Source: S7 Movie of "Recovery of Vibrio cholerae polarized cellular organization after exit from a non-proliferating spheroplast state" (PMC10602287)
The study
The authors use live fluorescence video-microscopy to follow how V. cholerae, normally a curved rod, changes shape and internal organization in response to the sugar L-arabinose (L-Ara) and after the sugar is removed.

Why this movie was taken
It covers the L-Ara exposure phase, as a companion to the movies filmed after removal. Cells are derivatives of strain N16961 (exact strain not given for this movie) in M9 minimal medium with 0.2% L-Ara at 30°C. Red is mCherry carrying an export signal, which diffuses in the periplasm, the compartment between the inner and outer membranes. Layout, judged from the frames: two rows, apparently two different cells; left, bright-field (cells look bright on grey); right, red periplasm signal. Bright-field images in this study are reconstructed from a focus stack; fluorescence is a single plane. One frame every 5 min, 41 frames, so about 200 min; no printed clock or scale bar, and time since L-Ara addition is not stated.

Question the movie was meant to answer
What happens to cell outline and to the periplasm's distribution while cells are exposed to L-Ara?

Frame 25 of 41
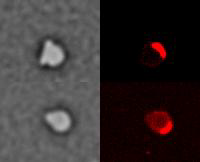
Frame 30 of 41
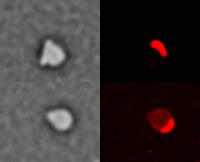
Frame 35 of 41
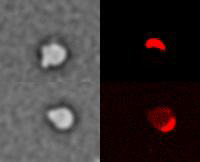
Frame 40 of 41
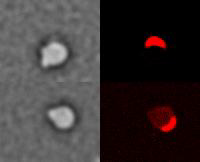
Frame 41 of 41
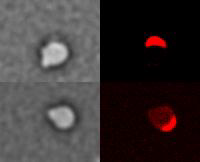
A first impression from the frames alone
Periplasmic pocket jumps onto an old pole while that pole empties of dense cytoplasm. Frames: after a slow drift, the mCherry pocket swings rapidly between about frames 32 and 34. The nearby projecting old end becomes a blunt corner in bright-field, and the pocket then settles as a symmetrical cap with a concave inner edge. The opposite old end stays in place, so the whole cell did not simply rotate. Inference: the inner membrane may have peeled from the last polar wall or envelope attachment and re-apposed along the flank, so that periplasmic fluid took the space the cytoplasm left. A slow-then-sudden course suggests release of an adhesion rather than diffusion. The background does not predict a mobile pocket.

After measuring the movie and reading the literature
Fluid pocket suddenly swings toward emptying cell end
In one of two cholera bacteria filmed while rounding up in arabinose, a swollen pocket of between-membrane fluid crept for over an hour. It then swung within about 10-15 minutes to where one end of the former rod had been, as that end lost its dense contents; part of the swing may be the cell itself turning.

When V. cholerae rounds up in L-arabinose, the cytoplasm balloons out of the old rod and excess periplasm collects in one pocket. The first reader claimed that in the upper cell this pocket creeps, then jumps onto a former rod end as that end empties.

The test that would settle the mechanism cannot be run: there is no membrane marker, fluorescence is one plane, and frames are 5 min apart. What follows rests on one event in one of two cells.

In the camera frame the event is clear. The pocket turned 1.8 ± 1.6° per frame from f9 to f31, then 5.7, 12.5 and 11.6° in successive frames, settling at 83-85°. With drift removed, bright-field at the former end fell from 54 to -20 between f31 and f35 while red rose from 28 to 226; on the old flank red fell from 237 to 10. Bright-field area stayed almost constant. The lower cell's pocket did not move.

How much is the cell turning? More than I first allowed. Undoing the turn that best fits bright-field leaves 8-21° of pocket movement, with a control error of about 9°, and at f35 the old flank then still looks red. The corner beside the pocket also moves as far as the pocket. Yet the opposite end turned only about 7°, a rigid 26° turn misplaces that end, and the emptied tip stays empty under every correction. The change is therefore not a simple rigid turn. A compound roll with deformation remains possible.

The best account, about 60%, is late assimilation of one rod end with a partial body turn: cytoplasm leaves the end and the pocket comes to lie there. That the end empties is well supported. That the pocket slid along the envelope is uncertain. Release of an adhesion is untested; wall rupture or a shape instability would look the same, and the order of events is unresolved.

The source says generally that all contents leave the envelope and join the spheroplast; Figs 1, 2, 6 and S2 show recovery only. The nearest paper, PMC4401780, already reports slow late assimilation of poles and one condensed periplasmic compartment in antibiotic-treated V. cholerae. What is left is the sudden swing timed with one end emptying. Five other movies showed no comparable event, but none is a direct test, and S1 has noisy single steps as large.

Verdict: a confirmed single event and a modest new case of a known process. 3D imaging every 10-30 s with membrane markers would separate peeling from turning.

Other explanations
1) Whole-body in-plane turn as main cause, about 20%. For: BF alone fits best with 18° at f35 (12°), and one 26° turn gives Dice BF 0.90 and red 0.93 against 0.87 and 0.62 without turning. Against: control intervals reach 0.92-0.94 in both channels; the lower end turned about 7°, not 26°, and a 26° turn misplaces it (BF 23 at f35 and -7 at f37 against 60 at f31); the best angle is unstable (18° at f35, 10° at f37); the tip loses BF under every turn tried.
2) Out-of-plane roll or tilt, about 15%. An axis through the lower end (about 220°) passes through the starting pocket (47°), so roll about it alone cannot swing the pocket (geometry). Adding stretch or squash did not improve the f31-35 joint fit (0.897, coarse grid) but did slightly for f31-37 (0.872 to 0.891), which goes against my reading. Compound roll plus deformation is not excluded.
3) Pocket fixed to one envelope patch and dragged with the corner: overlaps 1 and 2. For: pocket-to-corner angle 63° before, 65° after. Against: lower end barely follows; by f37 a residual 21° remains and the tip box is red (139) even after undoing the BF-best turn.
4) Drift, focus, saturation, splicing: under 5%.

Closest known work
Nearest: PMC4401780 (opened), V. cholerae under cell-wall antibiotics. Same: only the poles of the original cell remain late and are 'assimilated into spheres as well, although this process occurred more slowly'; periplasm condenses into one compartment that appears to push the cytoplasm aside. Differs: antibiotic instead of L-Ara, and no movement of the compartment in the passages read. Left as new: one event in which pocket displacement accelerates at the time one end empties.
PMC10602287 (source, opened): general statement above.
PMC7991099 (opened): E. coli L-form conversion, large spheres with vast periplasm; no such motion in passages read.
PMC5511345, PMC8372035, PMC8853513, PMC7264237: search openings only. The earlier L-Ara spheroplast paper (source reference 28) was not found by search and is unchecked.

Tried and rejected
Rejected as cause: drift, duplicate frames, clipping. Not rejected: partial body turn, compound roll. Came out against the strong 'slides onto the pole' claim: body-frame test, with residual turn 8-21° and control error 9°; shared turning of pocket and corner; S1 single steps up to 13.4°. Not resolvable: whether cytoplasm left before the pocket arrived; the tip's BF falls slightly at f31-32 (62 to 54 to 47, drift-corrected) with red rising little, but box noise is several units. The first lower-cell print was truncated and redone.

